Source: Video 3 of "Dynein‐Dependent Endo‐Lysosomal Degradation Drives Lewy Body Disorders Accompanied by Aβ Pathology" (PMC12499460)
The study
The authors culture mouse primary hippocampal neurons in the bottom of a dish, beneath membrane inserts carrying hippocampal brain slices from 9-month-old wild-type or 5xFAD (Alzheimer's model, with Aβ plaques) mice. The two layers share medium. They ask how substances released from the slices affect organelles in the neurons and the handling of α-synuclein fibrils.

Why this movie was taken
It is the wild-type slice condition of a live-imaging pair; a separate movie shows the 5xFAD slice condition. Neurons were transfected with LAMP1-GFP (green), which labels lysosomes and late endosomes. Single panel, one colour, 30 frames. The printed clock runs from 00:00 to 00:29, one unit per frame; it is probably minutes:seconds, but the unit is not stated. No scale bar is shown. The supplement does not mention fibrils for this movie.

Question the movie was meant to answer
How do LAMP1-GFP-labelled organelles look and behave over time in a neuron co-cultured with wild-type slices?

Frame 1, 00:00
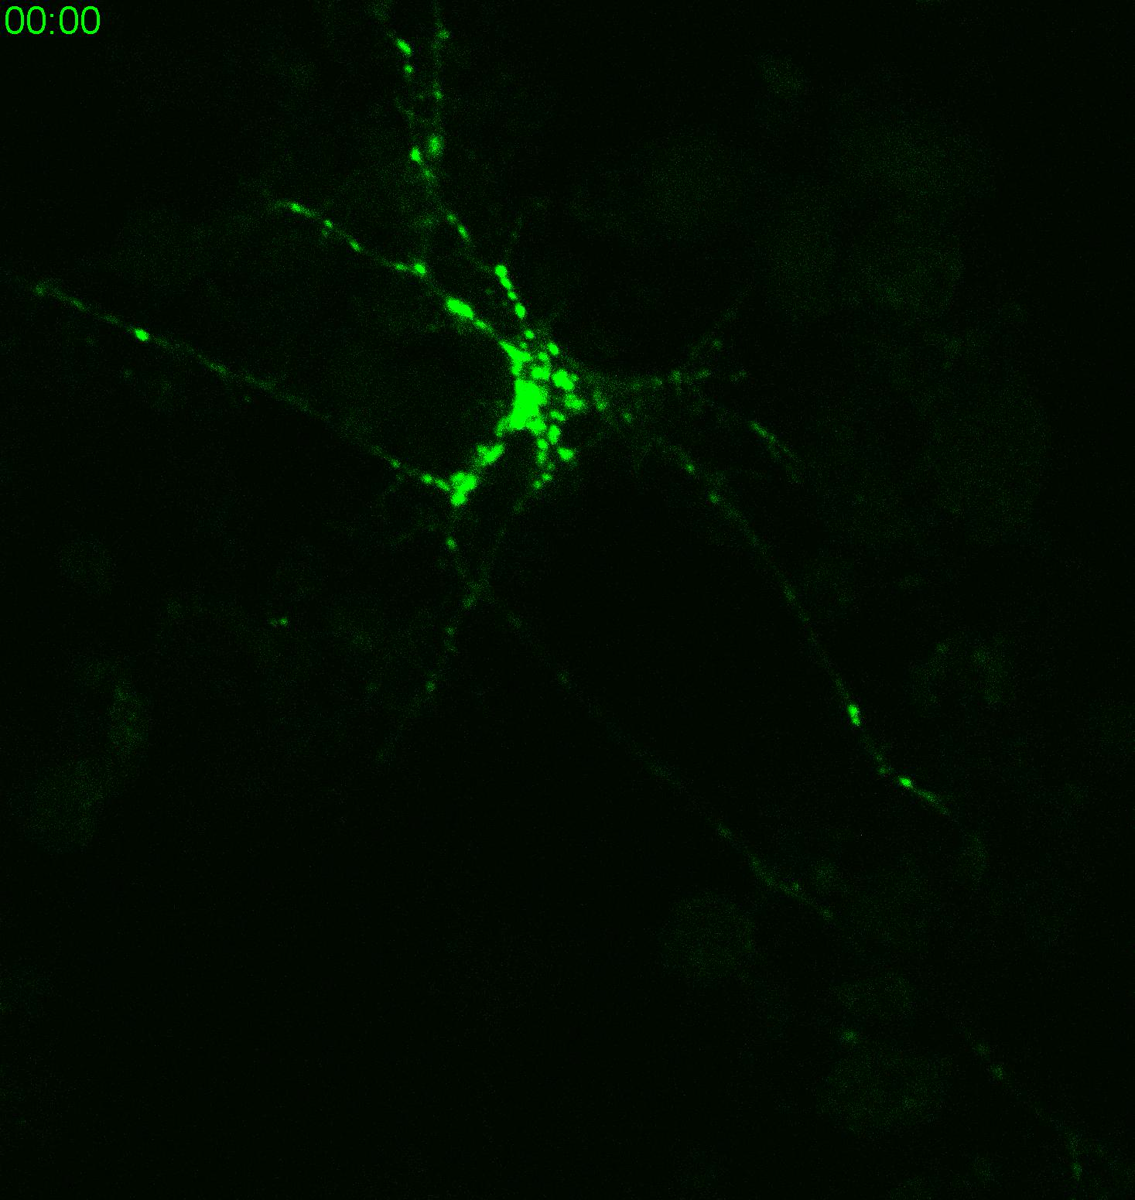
This hippocampal neuron keeps most of its late endosomes and lysosomes in and around the cell body and spreads the rest along its neurites. LAMP1-GFP sits in the membrane of these organelles, so it reports where they are, not whether they are acidic or degrading cargo. In neurons generally, dynein carries endosomes inward along microtubules, where they mature and fuse with degradative lysosomes concentrated near the soma, while kinesins send some LAMP1 organelles back out. That traffic clears endocytosed material, which in this study would include α-synuclein fibrils, though none are mentioned for this movie. The test is how the organelles look and behave when the neuron shares medium with a wild-type slice, the reference for the 5xFAD condition.

At the start, the soma holds a dense LAMP1 cluster, too bright to resolve into single organelles, with separate round puncta beside it. Organelles also crowd a proximal process up to its branch point, and line up as beads along several thinner neurites, a few lying far from the soma. The elongated bright bodies may be tubular lysosomes or several packed together. The distribution looks like an intact, polarised endolysosomal system, but one frame cannot show which organelles are moving, and dendrites and axon cannot be told apart securely.

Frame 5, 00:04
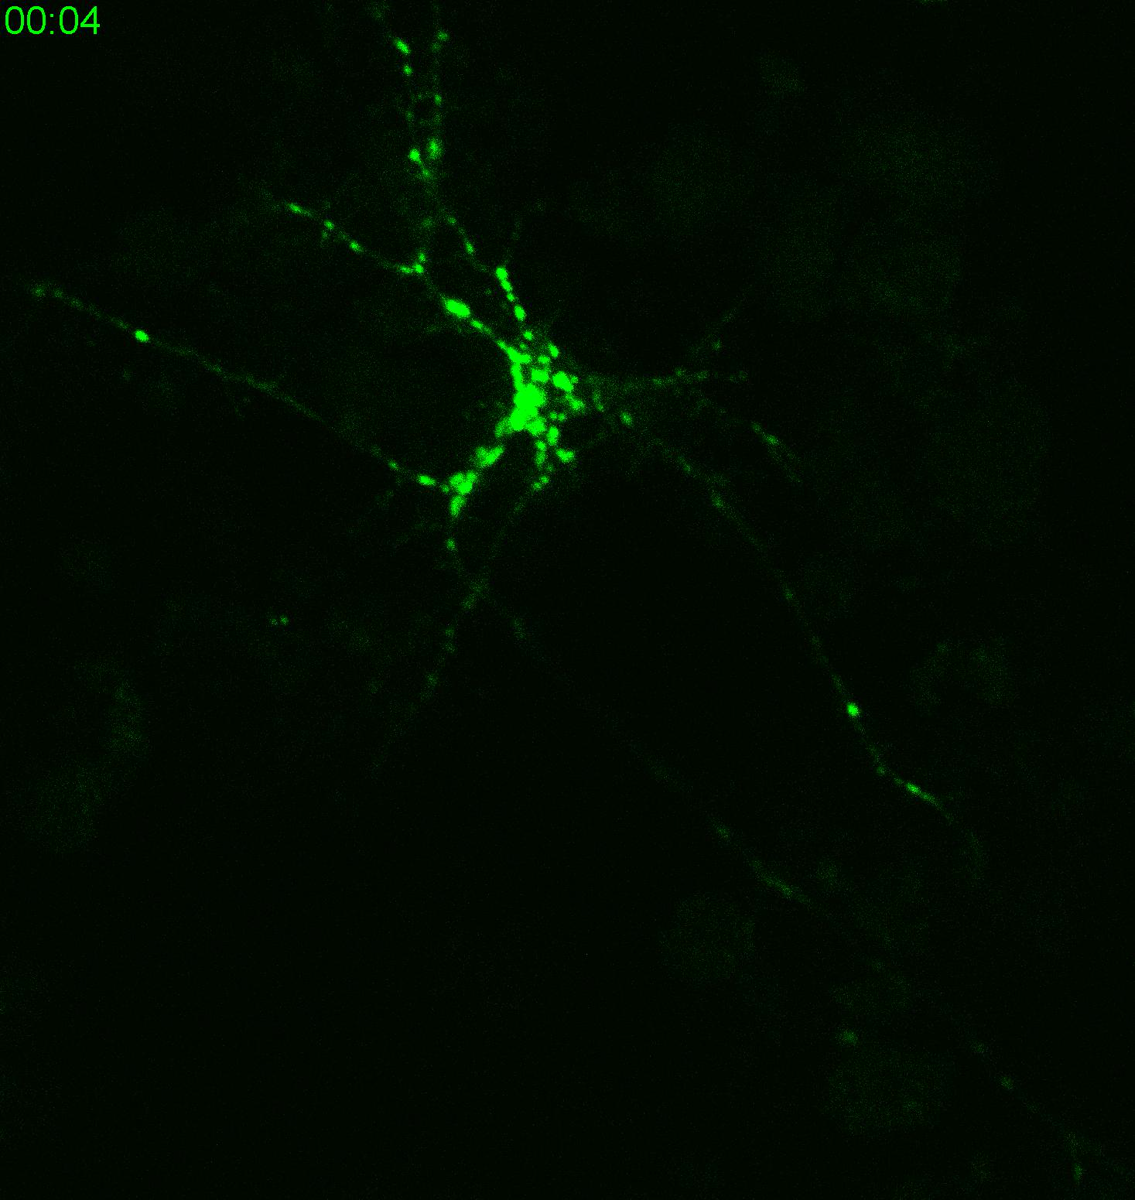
Most late endosomes and lysosomes in this neuron stay where they were over these four clock units, so the pool looks largely docked or paused, but a few are already being carried. The somatic cluster, its surrounding puncta and most neuritic beads keep their positions, including the bright one far out on one of the neurites leaving the branch point.

On the longer, thinner neurite that leaves the same branch point, a faint LAMP1 organelle edges outward until 00:02, then turns and runs toward the soma, covering several of its own lengths by 00:04. Such a fast, directed run is probably microtubule transport, driven by dynein if this neurite is the axon. Far out on it another organelle creeps outward. In a neurite on the other side of the soma, one of a pair moves inward away from its partner.

At the branch point, the compact LAMP1 group stretches by 00:01, leaving a body at the mouth of the thin neurite that stays there. An organelle probably slid a short way, though a tubule extending from the group would look the same. On the long neurite on the opposite side of the soma, a distal organelle creeps slightly outward.

Fainter puncta near the soma come and go, so focus or noise could explain them. No fusion or fission can be confirmed yet.

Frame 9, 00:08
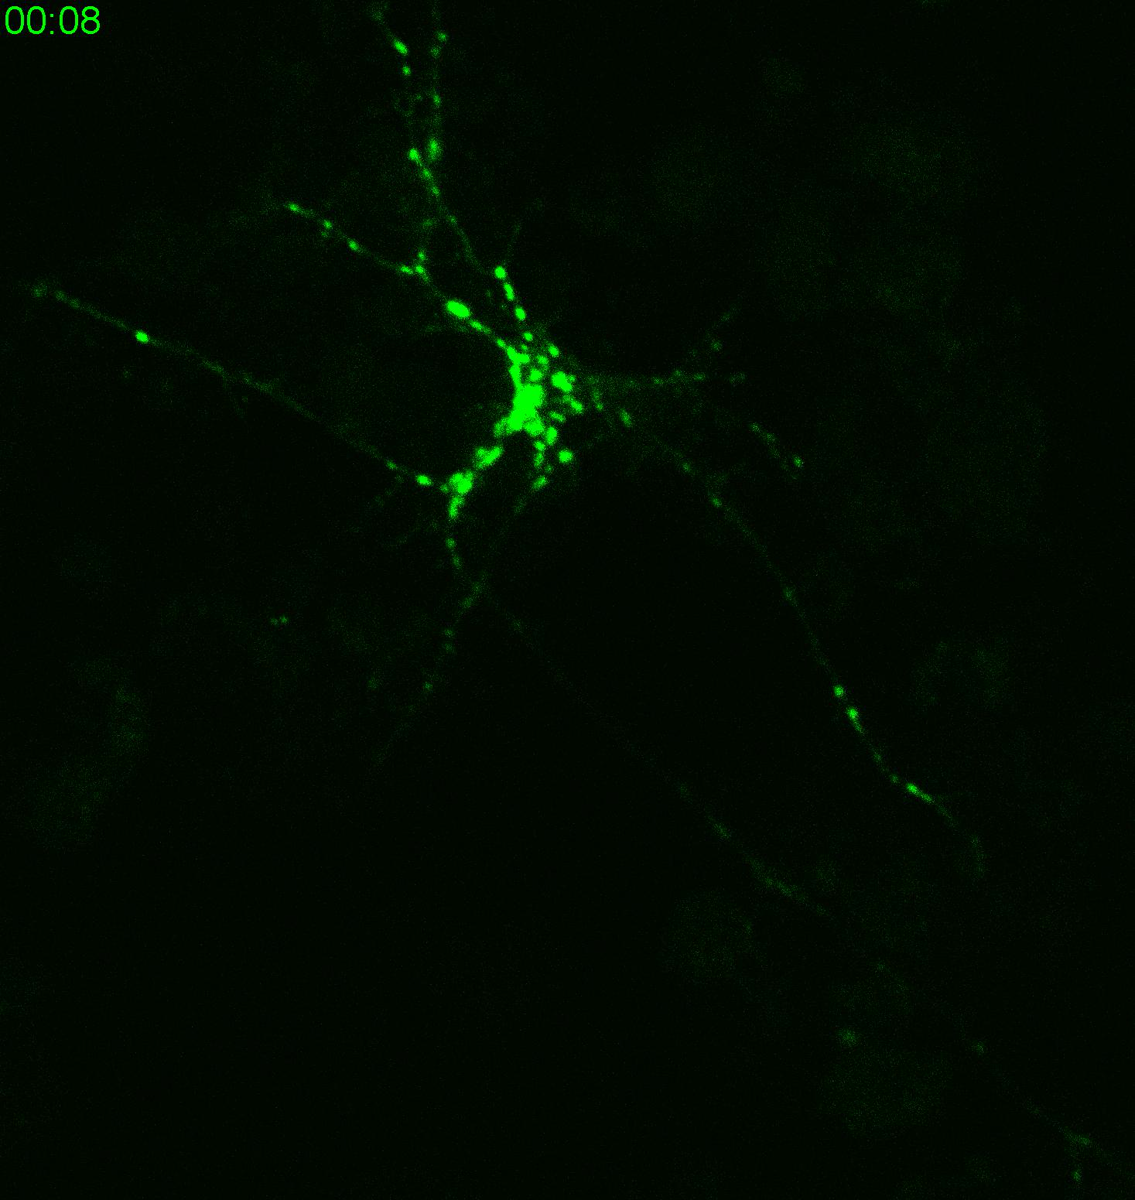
A mobile minority of LAMP1 organelles travels along the neurites in both directions, while the somatic pool and branch-point cluster stay largely in place. The thin, very long neurite leaving the branch point carries traffic both ways. Far out, an organelle that had been creeping runs outward at every step and covers many times its own length. Nearer the soma, the inward traveller keeps going, passes where another neurite crosses and by 00:08 lies just short of a small stationary body below the branch point. If this process is the axon, as its length suggests, kinesin probably drives the first and dynein the second.

Movement elsewhere is more stop-and-go. On a short neurite beside the soma, one organelle steps outward by 00:05, pauses, then advances by 00:08. On the other side of the soma, the organelle that had crept inward reverses after 00:04, passes its stationary partner at 00:07 and is well beyond it by 00:08.

On the long neurite opposite the branch point, the bright distal organelle elongates at 00:06, becomes a doublet at 00:07 and is two bodies by 00:08, the new one nearer the soma. This could be fission or the parting of two overlapping organelles. Dendritic microtubules have mixed polarity, and dynein supports late-endosome movement both ways in dendrites (PMC10035078), so direction alone cannot name the motor there.

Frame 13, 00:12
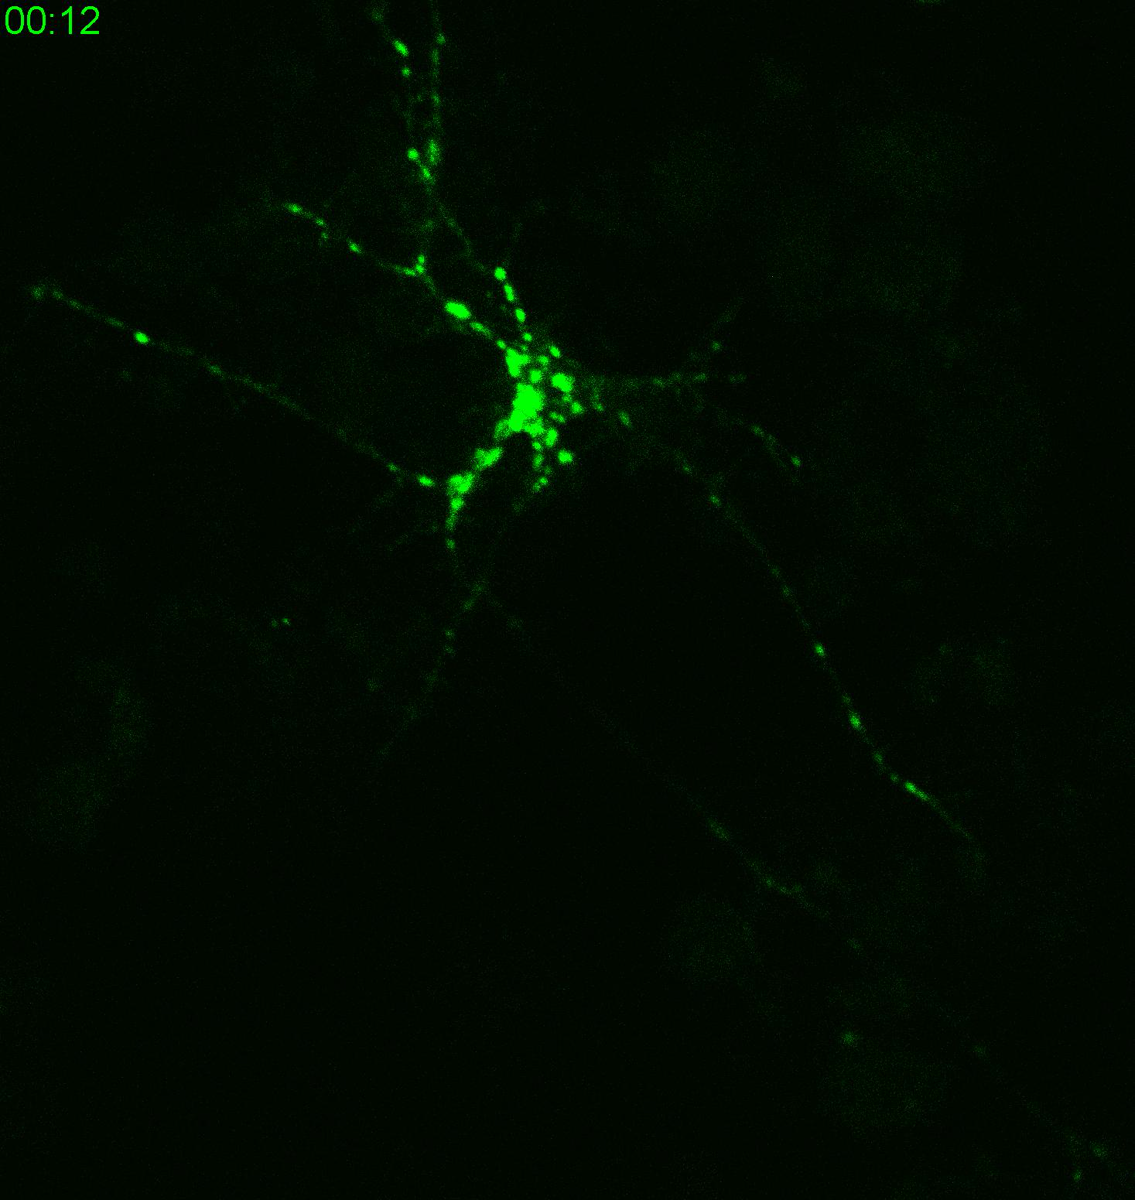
One of the two bodies that parted on the long neurite opposite the branch point is now carried toward the soma, while its partner stays near the original site. The inner LAMP1 organelle steps inward by 00:09, stalls until about 00:10, then moves again through 00:12, opening a gap of several organelle lengths. Such independent, stop-and-go movement suggests motor transport on microtubules. Dynein is a good candidate, especially if this neurite is axonal, but a kinesin could drive inward travel on a dendrite's mixed-polarity microtubules. Whether the separation began as fission or overlap remains open.

Other runs end in docking. On the thin neurite, the inward traveller reaches the small stationary body below the branch point by 00:09 and is not seen separately again, so it has docked there or fused. The outward traveller slows, reaches a position just past a distal fork by 00:09 and stays there. On the other side of the soma, the outward traveller joins two stationary bodies, and signal shifts between them.

In the soma, the upper part of the LAMP1 cluster pulls apart from the main mass from about 00:10, probably through small rearrangements of packed organelles. The body at the branch mouth begins to lengthen down the shaft by 00:11. Most other organelles hold position.

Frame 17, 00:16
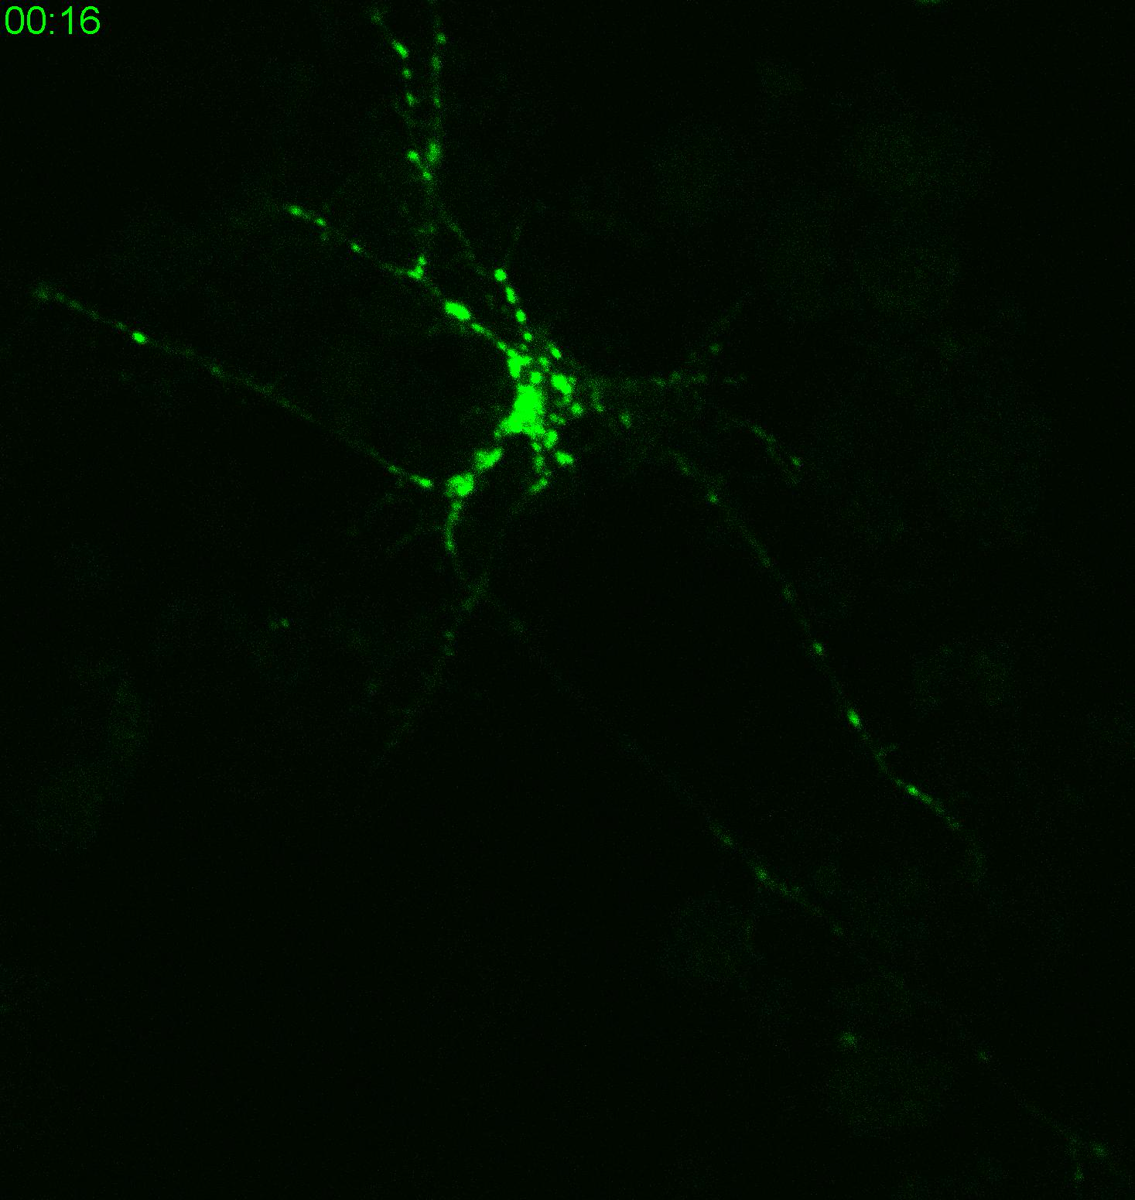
A LAMP1 organelle makes a new outward run in one of two parallel neurites, adding to the evidence that late endosomes and lysosomes switch between docking and motor-driven transport. The pair there, which an outward traveller had joined by 00:09, becomes a streak at 00:13. By 00:15 one body lies farther from the soma, and by 00:16 it is well clear, while two others remain. The earlier traveller may have paused and set off again, or handed its place to another. A kinesin could carry it, but the neurite's identity leaves the motor uncertain. On the thin neurite below the branch point, another organelle steps outward at 00:14 and joins a stationary group by 00:15.

At the branch point, the body at the mouth of the thin neurite keeps lengthening, and by 00:15 its outer end reaches the small stationary body farther along, so the two read as one continuous streak. The cluster behind it rounds up. The LAMP1 signal in the mouth changes little while it spreads, which fits the same membrane being drawn out along microtubules as a tubule, or packed organelles sliding apart.

On the neurite opposite, the separated organelles now largely hold position, so the inward run has paused. The somatic pool stays packed.

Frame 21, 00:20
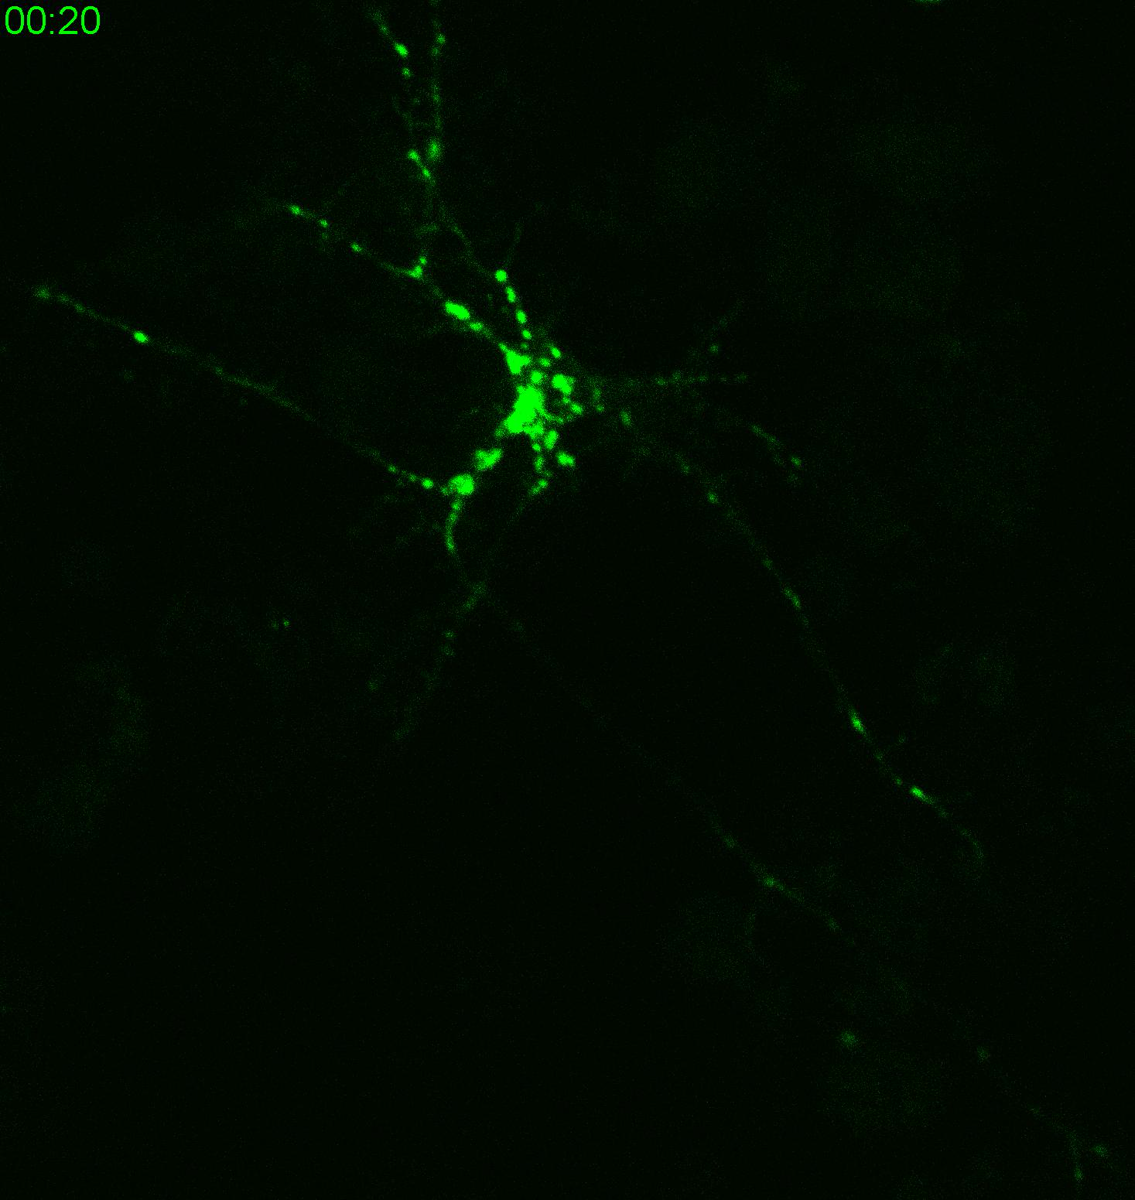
The neuron resumes carrying one LAMP1 organelle toward its soma, so the stall on the neurite opposite the branch point was a pause rather than permanent docking. The inner body of the separated pair moves inward at every step from 00:16 to 00:19, then stops at 00:20 about one organelle length short of a fainter, stationary organelle. The two are still distinct, so contact is not shown. Its former partner and the bright body beyond it hold position, so this is transport of a single organelle, not movement of the neurite. Dynein remains a good candidate if this is an axon.

In the parallel neurite, the outward run continues. The travelling organelle reaches the next pair of beads at 00:17, overlaps them at 00:18, and a fainter body emerges on their far side by 00:19 and moves on at 00:20. It probably passed the docked organelles, though an exchange in which one stayed and another left would look alike.

The streak below the branch point stays elongated, and the somatic pool stays packed, which fits a largely docked reserve with only occasional runs.

